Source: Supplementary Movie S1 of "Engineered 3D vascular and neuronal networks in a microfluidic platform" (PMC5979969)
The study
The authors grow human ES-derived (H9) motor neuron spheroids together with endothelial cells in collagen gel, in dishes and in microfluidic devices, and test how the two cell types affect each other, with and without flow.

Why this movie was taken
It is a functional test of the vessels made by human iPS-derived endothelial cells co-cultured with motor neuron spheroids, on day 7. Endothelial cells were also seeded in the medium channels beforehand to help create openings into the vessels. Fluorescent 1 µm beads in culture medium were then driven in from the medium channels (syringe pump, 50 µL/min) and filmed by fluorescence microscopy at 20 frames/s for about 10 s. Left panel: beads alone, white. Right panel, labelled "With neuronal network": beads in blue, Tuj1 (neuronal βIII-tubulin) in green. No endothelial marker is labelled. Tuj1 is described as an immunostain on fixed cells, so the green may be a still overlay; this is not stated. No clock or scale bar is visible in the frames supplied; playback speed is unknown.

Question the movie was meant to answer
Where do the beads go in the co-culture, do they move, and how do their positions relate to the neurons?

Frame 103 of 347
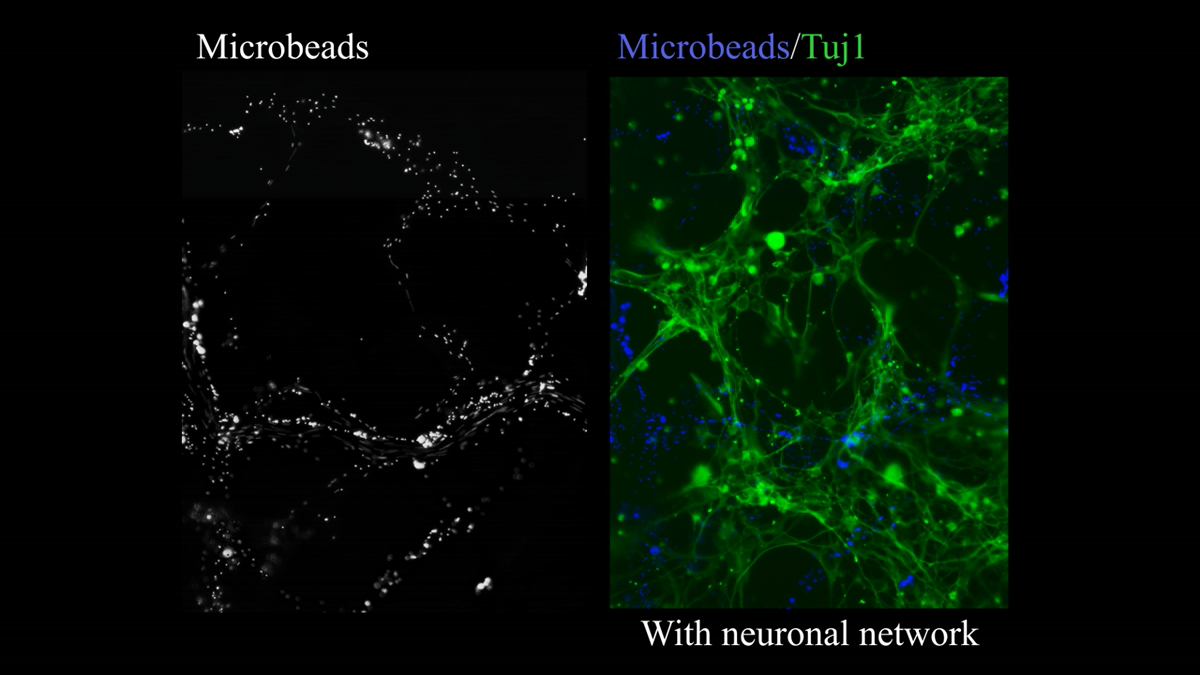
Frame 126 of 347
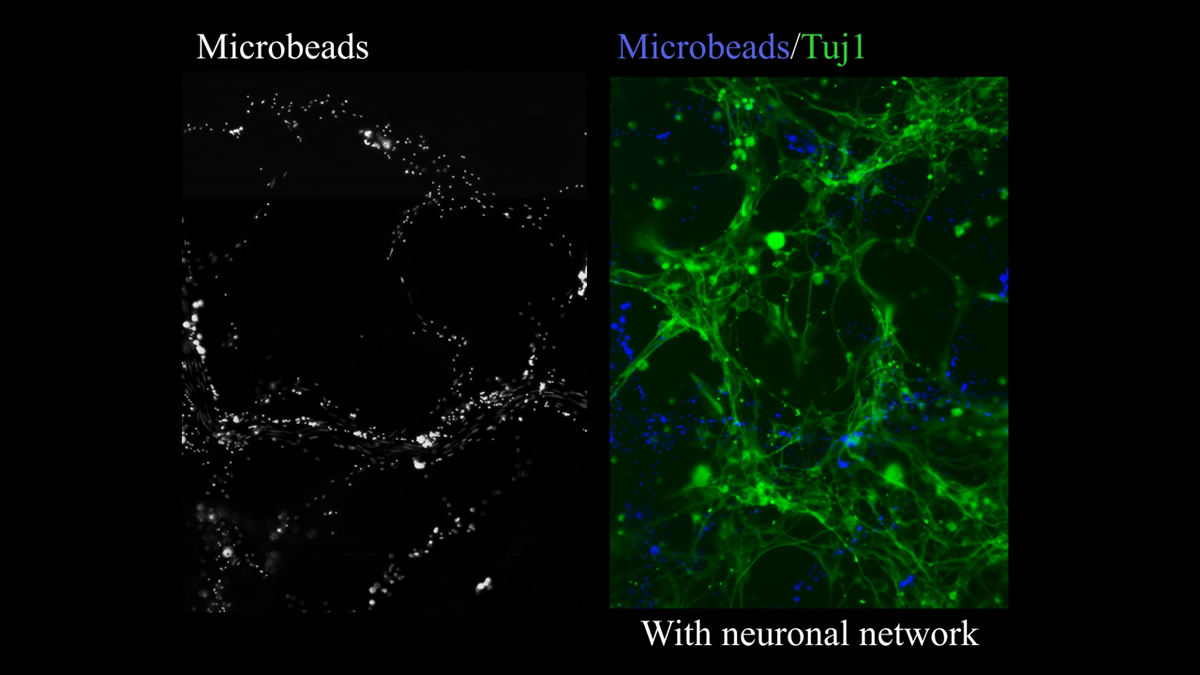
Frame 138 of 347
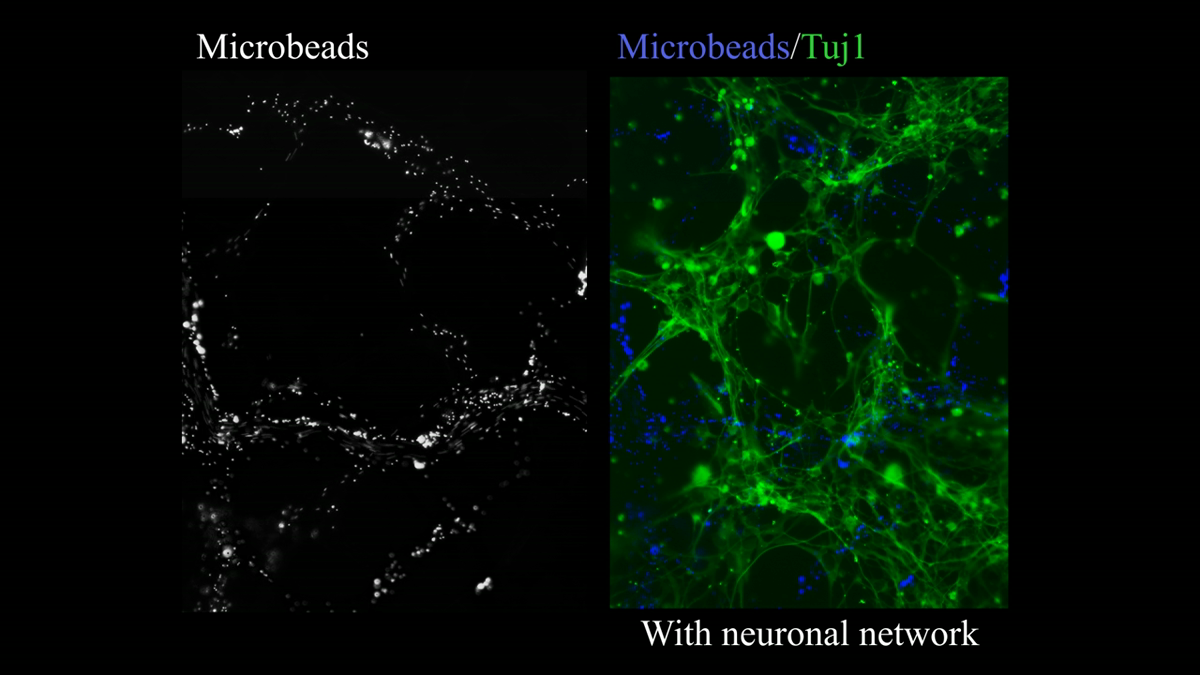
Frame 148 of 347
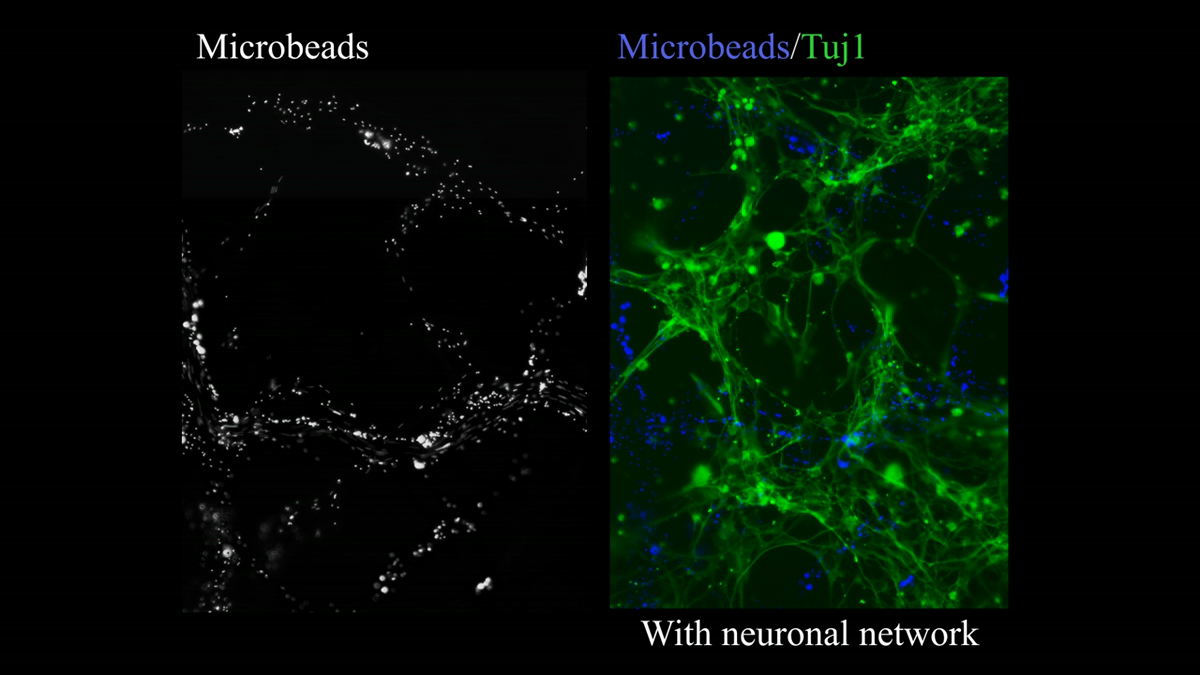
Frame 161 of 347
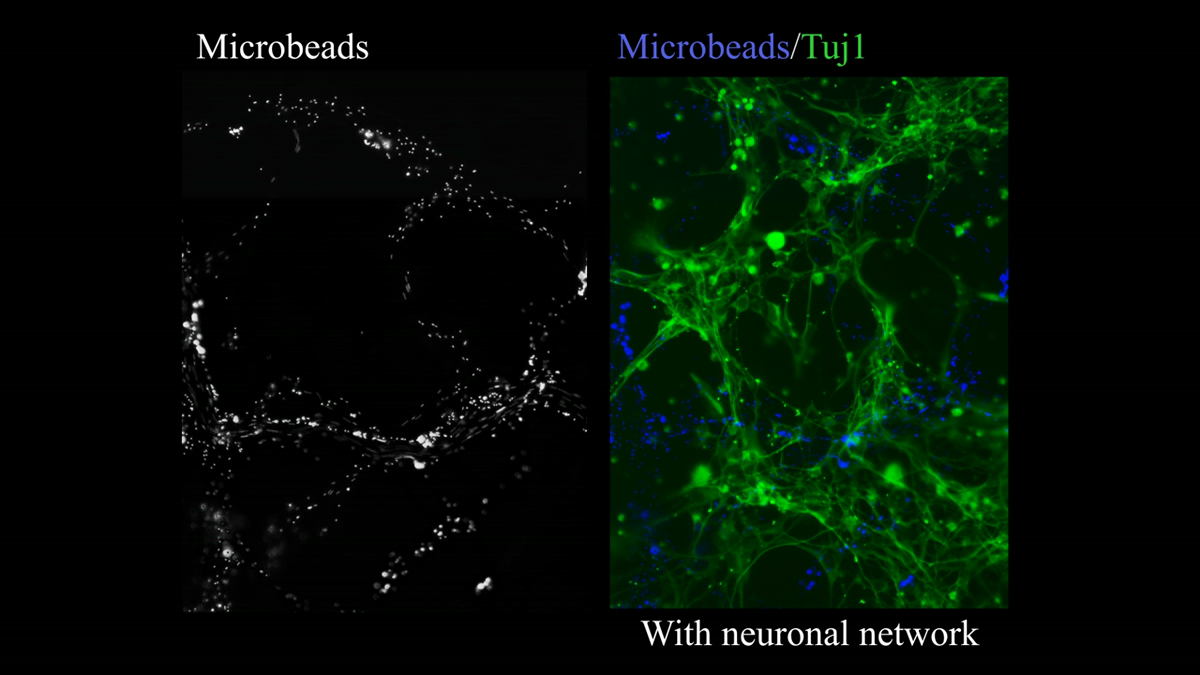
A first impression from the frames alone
A lone bead appears to creep steadily through gel the notes call bead-free. Across the close-ups, one isolated sharp bead appears to shift slowly toward the upper vessel, while a small static bead group nearer the left-hand limb and the trunk's wall clumps hold position. If so, whole-gel or stage drift does not explain it. A 1 µm bead should be strongly hindered in dense collagen, so it may mark a very narrow unseen lumen or sprout, a collagen-free track, interstitial flow through a loose gel region, or transport on a cell. Interstitial flow would probably run from the higher-pressure trunk toward the upper vessel. The shift is small and judged by eye; the notes did not mention it.

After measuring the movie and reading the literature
Lone bead really creeps; thin side-branch suspected
One tiny bead outside the obvious vessels really does drift about 15 micrometres in roughly 9 seconds, slowing as it goes; a nearby file of slow beads makes a thin, poorly flushed side-branch the likeliest reason, but no vessel wall was stained and this is one bead in one movie.

What cannot be shown comes first. There is no endothelial label, no depth stack, no pump-off period and no second bead movie, so the cause of the motion is untested. The case is one lone bead in one movie.

The motion itself is real. Over 81 distinct pictures the bead moves 15 px toward the upper vessel, and the separately rendered right panel agrees. By the Fig. 5e scale bar this is about 15 µm in roughly 9 s. Static reference beads do not drift. Of five isolated single beads, three are static, one creeps 2 px and this one moves 15 px. "Steadily" is wrong: speed falls about fivefold, and the final freeze is partly compression.

The first reader missed a second, better populated case. Left of the island, five moving beads follow one thin line. Three arrive from the limb-vessel side during the movie; one reaches the lower end and stops there among about five static beads, and none is seen leaving. This looks like a slow side-branch that collects beads at its end, although its wall is not labelled either.

By analogy, the lone bead most likely rides slow fluid in a similar thin branch (about 50%). Beads of this size are known to enter collagen sprouts once wide enough (PMC8044977), and thin endothelial processes are visible in this type of culture. Several results count against certainty. No bead enters or leaves the central track. No wall shows in the brightened background. The slowing may not be local, since three of six other slow beads also slowed. Interstitial flow along a locally open gel track remains a serious rival: about 3 µm/s has been measured in related networks (PMC11234398), and another isolated bead creeps. Out-of-focus vessel fluid is possible, as brightness varies. Transport on a neurite is weakly supported, because Tuj1 along the path is no brighter than in a quarter of random placements.

The source paper draws both tracks in Fig. 5e, but the text read and supplement legends do not mention them. Fig. 6 shows no beads; the supplementary images could not be displayed.

Verdict: a confirmed, modest observation, already plotted without comment, and probably an ordinary case of slow flow in a thin branch. What is left as new is only the measurement. An endothelial label with pump on and off would decide between lumen and gel flow.

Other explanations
Interstitial flow along a loose or collagen-cleared track, about 20%. For: about 3 µm/s interstitial flow was measured under transmural pressure in similar networks (PMC11234398), the same order as this bead; another isolated bead creeps 2.0 px. Against: 3 of 5 isolated beads are static, though they could simply be stuck. Cannot be separated from a lumen without a wall marker.
Slow fluid near a wall of a wider vessel or gap above or below focus, about 15%. For: peak brightness changes 133 to 64 to 163, so depth may change. Against: the bead is alone. No z data.
Carried on or in a cell or neurite, about 10%. For: the path ends beside a Tuj1 process. Against: 25-27% of random placements are as bright in Tuj1, so no enrichment shown; about 3 µm/s at the start is fast for cell-surface transport (established knowledge). Registration of the fixed-stain green is unknown.
Drift, rendering artefact or Brownian motion alone, under 3%: against static beads, both panels and the size of the displacement. Only the final freeze is codec-affected.

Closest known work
Nearest: PMC8044977 (passages opened). Same: 1 µm fluorescent microspheres in endothelial sprouts in collagen, used to reveal a lumen; no entry below 6 µm sprout diameter, entry in all at 11 µm or more. Differs: sprouts from a parent channel, labelled, no creep speed in the passages read. Left as new: only the measured speed of one bead and one slow track in a neuron co-culture.
PMC11234398 (passages opened): about 3 µm/s interstitial flow in microvascular networks under transmural pressure; same order of speed, but measured by dye and volume.
PMC12821219 (passages opened): about 10 µm beads and simulated vessel plus interstitial flow, including vessels beads did not enter; vessel speeds average about 100 µm/s.
PMC3514279 (passages opened): 1 µm beads perfused through collagen capillary beds; no stray-bead analysis in passages read.
PMC12304211 (passages opened): 1 µm beads embedded in fibrin-collagen gel to read local stiffness from thermal fluctuation.

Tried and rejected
Drift: rejected by static beads. Rendering artefact: motion repeats in the right panel; last freeze suspect. Brownian motion alone: too small. My earlier claim that the slowing is local: withdrawn, since 3 of 6 comparison beads also slow, although frame-to-frame correlation in the upper vessel, link and trunk is flat; the lower-right vessel becomes more correlated. My earlier claim that all other isolated beads are static: withdrawn, one creeps 2.0 px. Tuj1 association: not above chance. Hidden wall in brightened background: none along path. Diffusivity from step jitter: abandoned, limited by compression. In a check six other tracks hopped between beads or merged and are not used; the flow section of a check was truncated and is not used.

